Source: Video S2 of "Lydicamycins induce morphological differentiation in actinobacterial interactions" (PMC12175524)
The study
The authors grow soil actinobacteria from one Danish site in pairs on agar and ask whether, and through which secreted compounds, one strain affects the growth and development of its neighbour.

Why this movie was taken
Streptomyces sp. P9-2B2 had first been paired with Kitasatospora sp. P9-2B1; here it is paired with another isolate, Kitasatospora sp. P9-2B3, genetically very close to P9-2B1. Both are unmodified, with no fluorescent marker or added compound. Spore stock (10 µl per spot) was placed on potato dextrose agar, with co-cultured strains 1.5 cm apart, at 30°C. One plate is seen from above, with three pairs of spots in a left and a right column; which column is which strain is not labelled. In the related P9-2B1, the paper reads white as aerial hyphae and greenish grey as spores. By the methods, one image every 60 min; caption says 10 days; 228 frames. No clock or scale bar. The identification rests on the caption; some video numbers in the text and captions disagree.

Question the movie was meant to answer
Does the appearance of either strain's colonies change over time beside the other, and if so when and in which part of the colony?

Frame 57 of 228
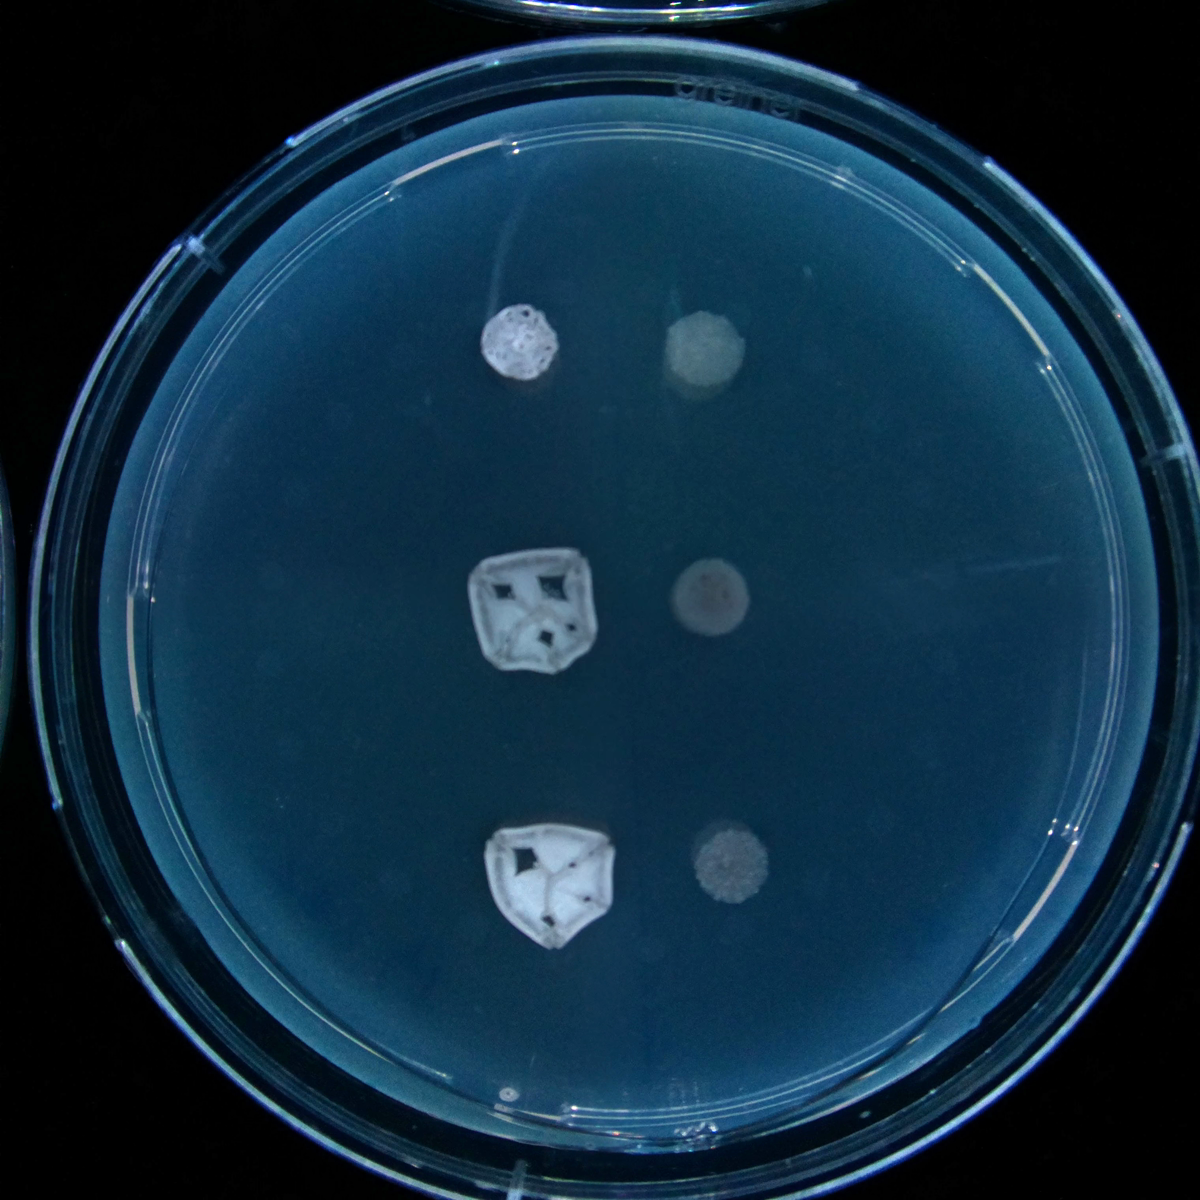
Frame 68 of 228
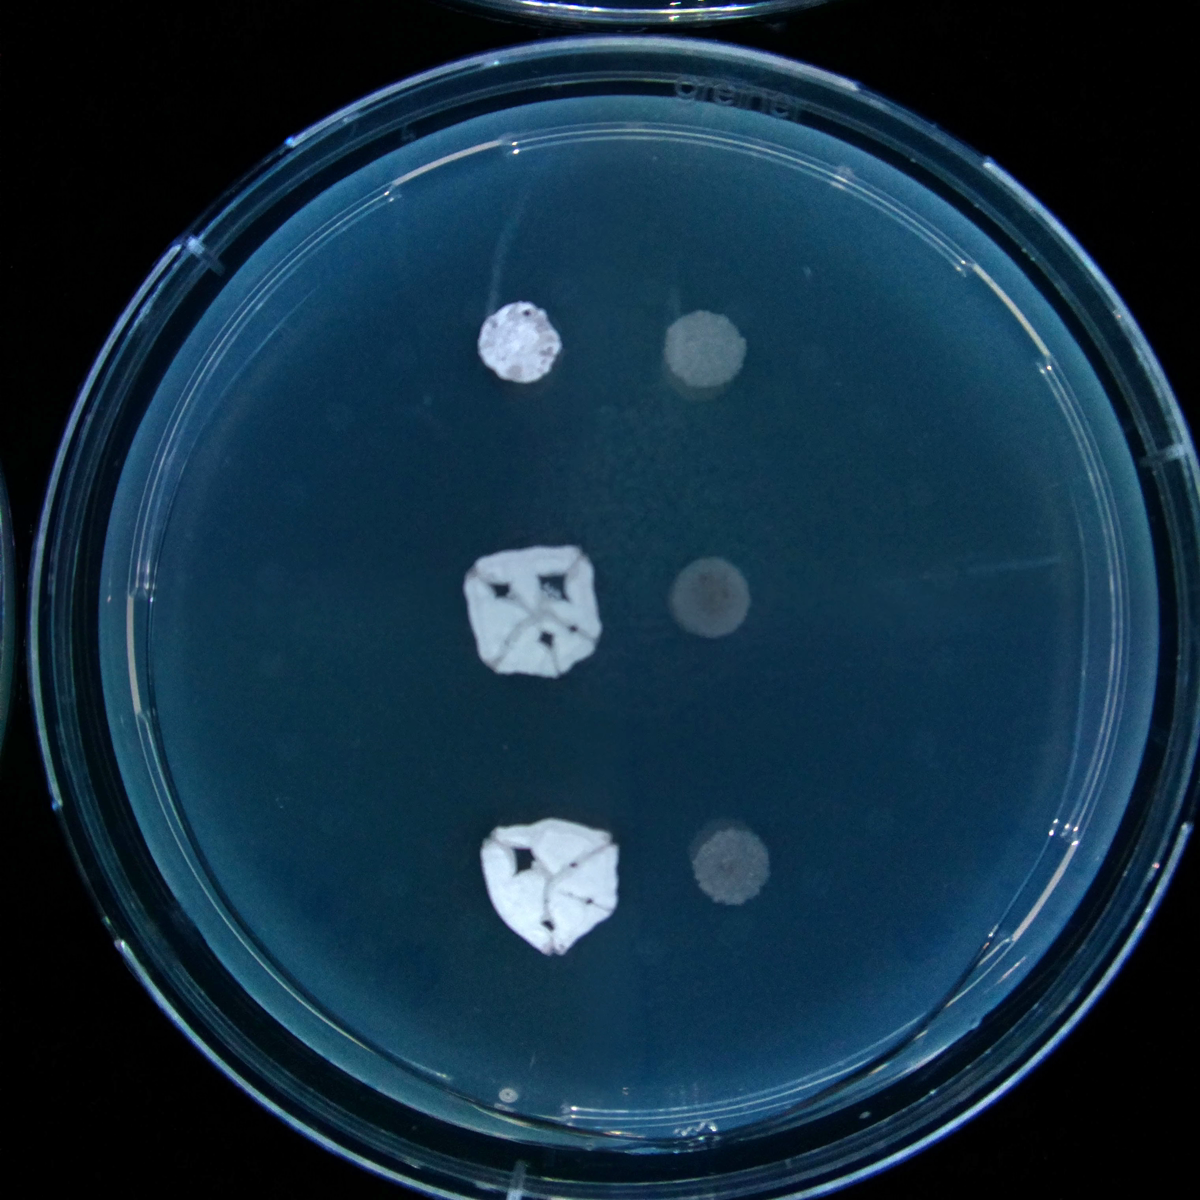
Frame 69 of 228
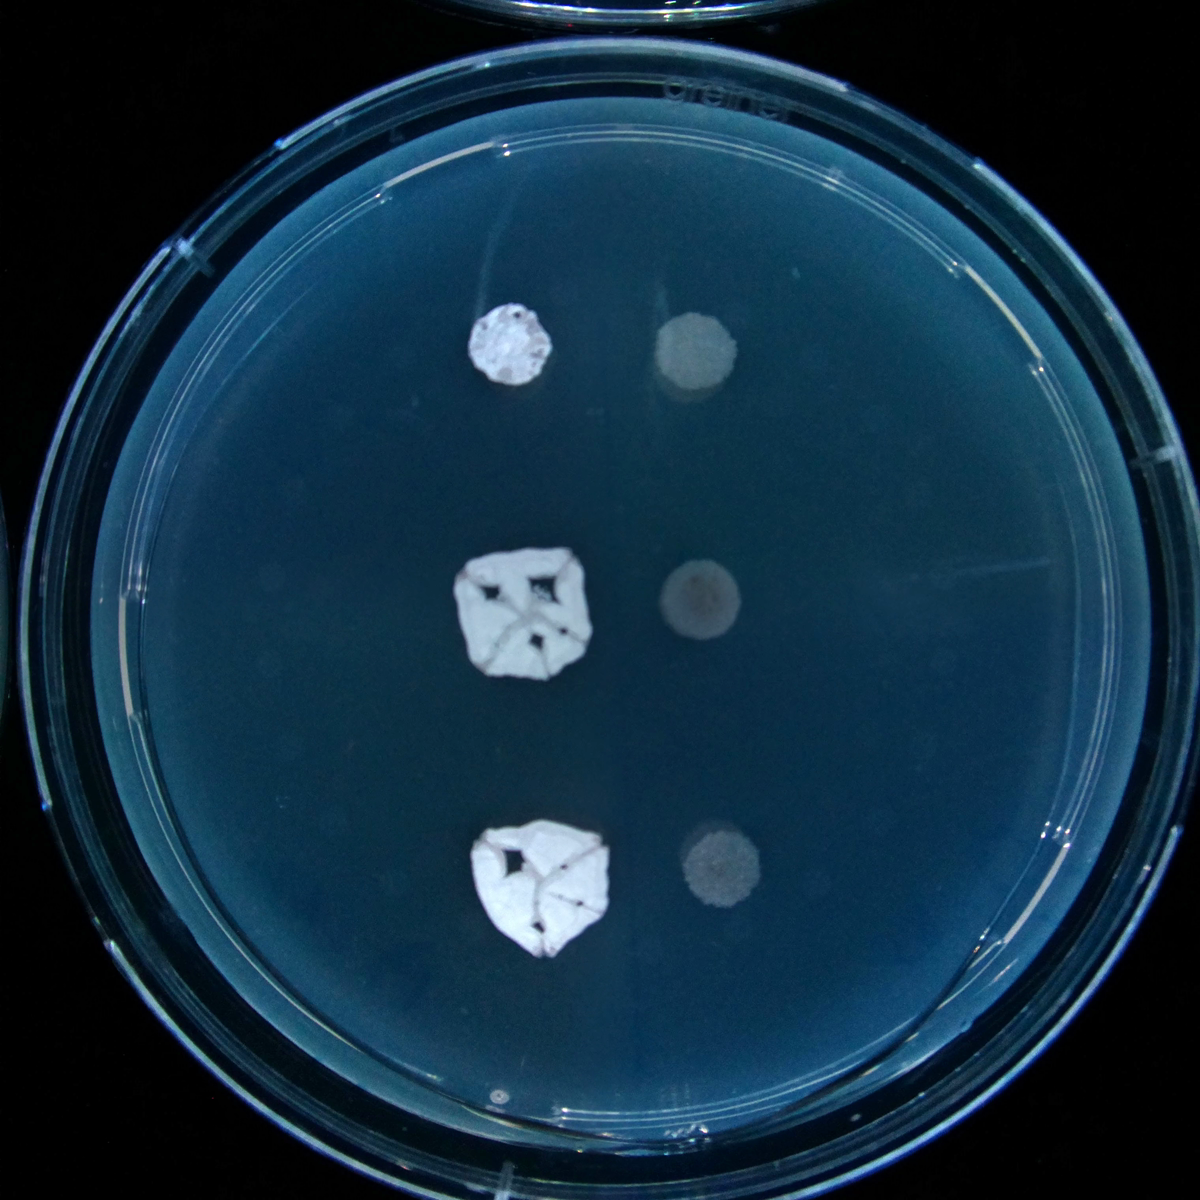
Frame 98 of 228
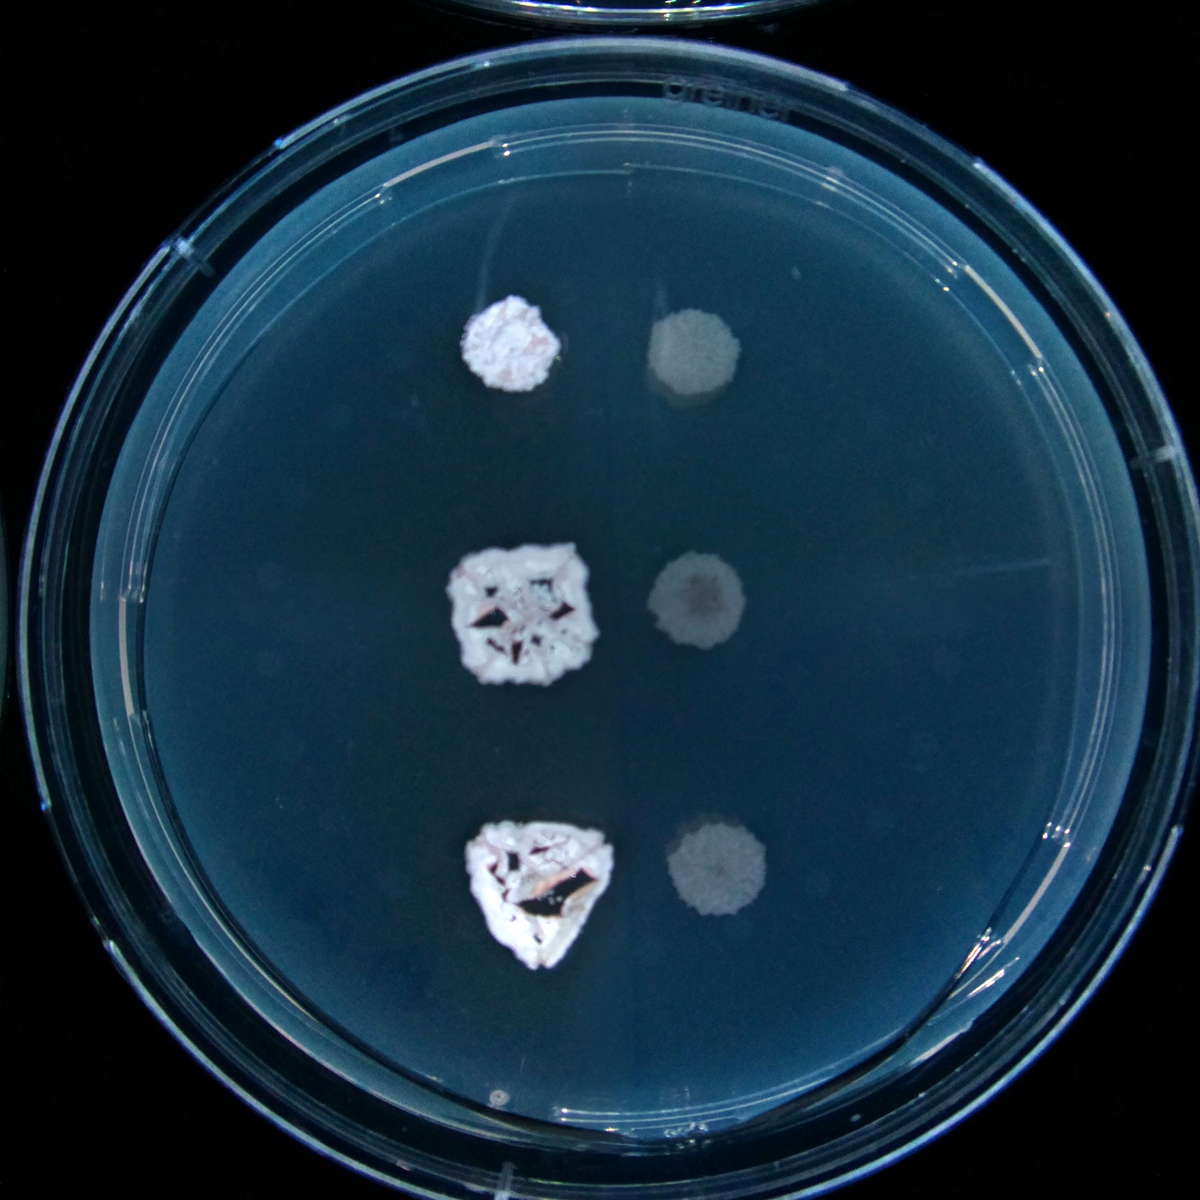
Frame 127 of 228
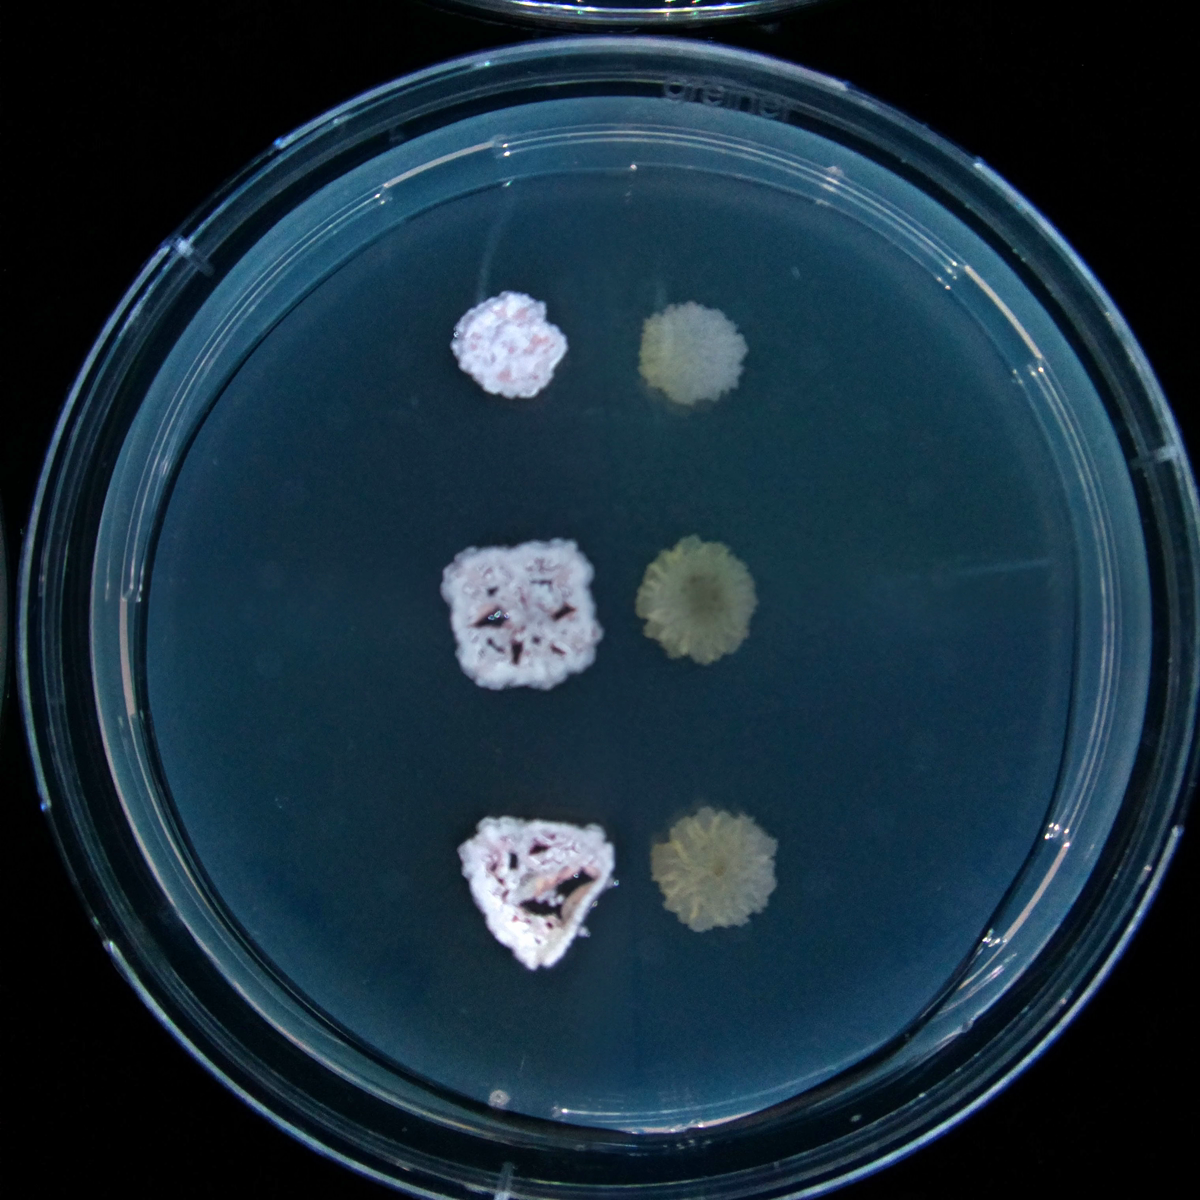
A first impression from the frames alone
The left colony that whitens first has the neighbour that responds last. Seen: the small top left colony is the first of its column to turn white (about frames 46 to 47), yet its right-hand neighbour starts yellowing only around frame 120, against about 103 in the lower pairs, and whitens and greys still later. Inference: the partner's aerial stage alone probably does not time the cue. Partner biomass, distance or total depletion fits better. The top right colony also started thin, so its own maturity is a confounder.

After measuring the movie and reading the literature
Earliest-whitening partner has the latest-responding neighbour
On one plate of three bacterial pairs, the pair whose left colony began whitening first had the right colony that changed colour last, by 16-34 hours; it also lay furthest from its small partner, but distance explains only part of the delay and the cause is untested.

What was not done comes first. No movie varies partner dose, spacing and responder age separately, so cause is untested, and the panels of Fig. S10 were not seen.

The left colonies whiten early; the right ones yellow, whiten and grey as a wave from the partner's side. Column identity is inferred from the paper's account.

The observation holds for 1 of 3 pairs on this plate. The small top left colony reaches 20% white at frame 47, against 55 and 51, but ties with the bottom one at half-white. Its neighbour yellows at 120, against 101 and 104, and turns white at its near edge at 166, against 132 and 140. Responder areas before the wave were close. A cruder measure shrinks the yellow lag to 8-10 h.

Partner whitening order did not set response order on 0 of 2 plates where it could be tested. In Video S1 the top and bottom partners whiten almost together, yet their neighbours' near edges yellow at 100 and 128.5. Whitening may still be required: all 6 partners were over 80% white at least 34 h before the response, which fits the paper's report that lydicamycin begins with aerial growth and accumulates.

The top pair is also widest apart, with the smallest partner and the last-appearing responder. At equal distance its yellow lag is 6-13 h instead of 18-19, but its white lag is still 20-27 h of 26-34. In S1, two pairs with unlike partner areas agree at equal distance, for distance and against biomass; the third stays 13-18 h late. An area-weighted diffusion model beats distance on the main plate, for biomass, but only at an implausibly high diffusion constant, and not on S1. Responder age predicts poorly: two colonies appearing 12 h apart yellowed within 3 h.

Yellow is also a doubtful mark of the cue. Beside the lydicamycin-deficient partner, P9-2B1 yellows from about frame 25, and its near side leads. The white front is safer and again puts the top pair last.

So the seen part is a mismatch between partner whitening order and response order; distance is a partial account, biomass and responder state remain open. The paper already shows distance dependence of the end state (Fig. 1B). What is left is a small measured timing case. The first reader's proposed experiment, varying left dose and spacing at constant right dose, would decide it, scored on the white front.

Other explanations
1. Partner biomass: about 25% as main cause on this plate. For: the late pair's partner has 41-44% of the others' area; an area-weighted diffusion model with neighbours beats distance alone on main (RMS 2.7 v 4.1 h yellow, 5.6 v 9.4 h white) and beats equal output per colony (8.3 and 15.4 h). Against: that fit sits at the grid's highest diffusion constant, which by my scale is too fast for an 855 Da molecule (inference); without neighbours it is worse (6.9 and 13.9 h); in S1 it is no better than distance (8.1 v 7.8 yellow, 13.2 v 7.0 white); S1's smallest partner has the first responder, though also the nearest.
2. Responder age or inoculum: about 30% as a contributor. For: top right appeared last (32 v 14 and 26). Against: middle and bottom appeared 12 h apart but yellowed within 3 h; S1 responders appeared within 3 h but yellowed up to 28 h apart.
3. Autonomous yellowing. For: beside the lydicamycin-deficient partner in S6, P9-2B1 yellowed from about frame 25 throughout; Fig. 5 shows its monoculture yellow. In that one colony the near side also led the far side (frame 41: 100 near, 87 centre, 72 far), so a near-to-far yellow gradient may arise without lydicamycin; uneven lighting or thickness is not excluded. This weakens yellow as a readout. The white front gives top last too, but bottom later than middle by 8 h.
4. Nutrient depletion: inseparable from biomass and distance here (10%).
5. Plate position: late pair is top on one plate and bottom on the other, so no fixed row effect over 2 plates; local effects not excluded (5%).
6. Partner aerial stage as a required earlier step: not refuted. All 6 partners were over 80% white at least 34 h before their neighbour responded.

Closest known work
PMC12175524 (source, passages and three figures opened): nearest. Same strains, distance dependence of the end state, cue linked to aerial stage and accumulating later. Left as new: onset times for six pairs on two plates and their mismatch with partner whitening order.
PMC8510531 (passages opened): S. coelicolor pigment strongest in the quarter nearest the neighbour; same spatial grading, no comparison with partner size or stage in the passages read.
PMC13538131 (passages opened): review of Streptomyces plasticity; nothing on this in the passages found.
PMC7689815 (opening only): co-culture-induced droplets; no timing in the opening.
PMC5482491 (opening only): threshold switch with colony size in quorum sensing; general idea, other system.

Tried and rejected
A fixed colour-step front detector fired on slow drift before the wave, as did the detrended column of a check, where main top even runs far to near; half-rise was kept because it follows the visible front. Near side alone +5 gives smaller lags and is reported above. The first diffusion fit had too narrow a threshold range and was repeated; most fits still mismatch the observed slopes or sit at a grid edge, so no mechanism is claimed from them. My first version said distance explains about half the lag, partners were white 40 h before, and condensation missed the onsets; the numbers do not support those wordings and they are corrected. No regression: six pairs, two plates, two responder strains.

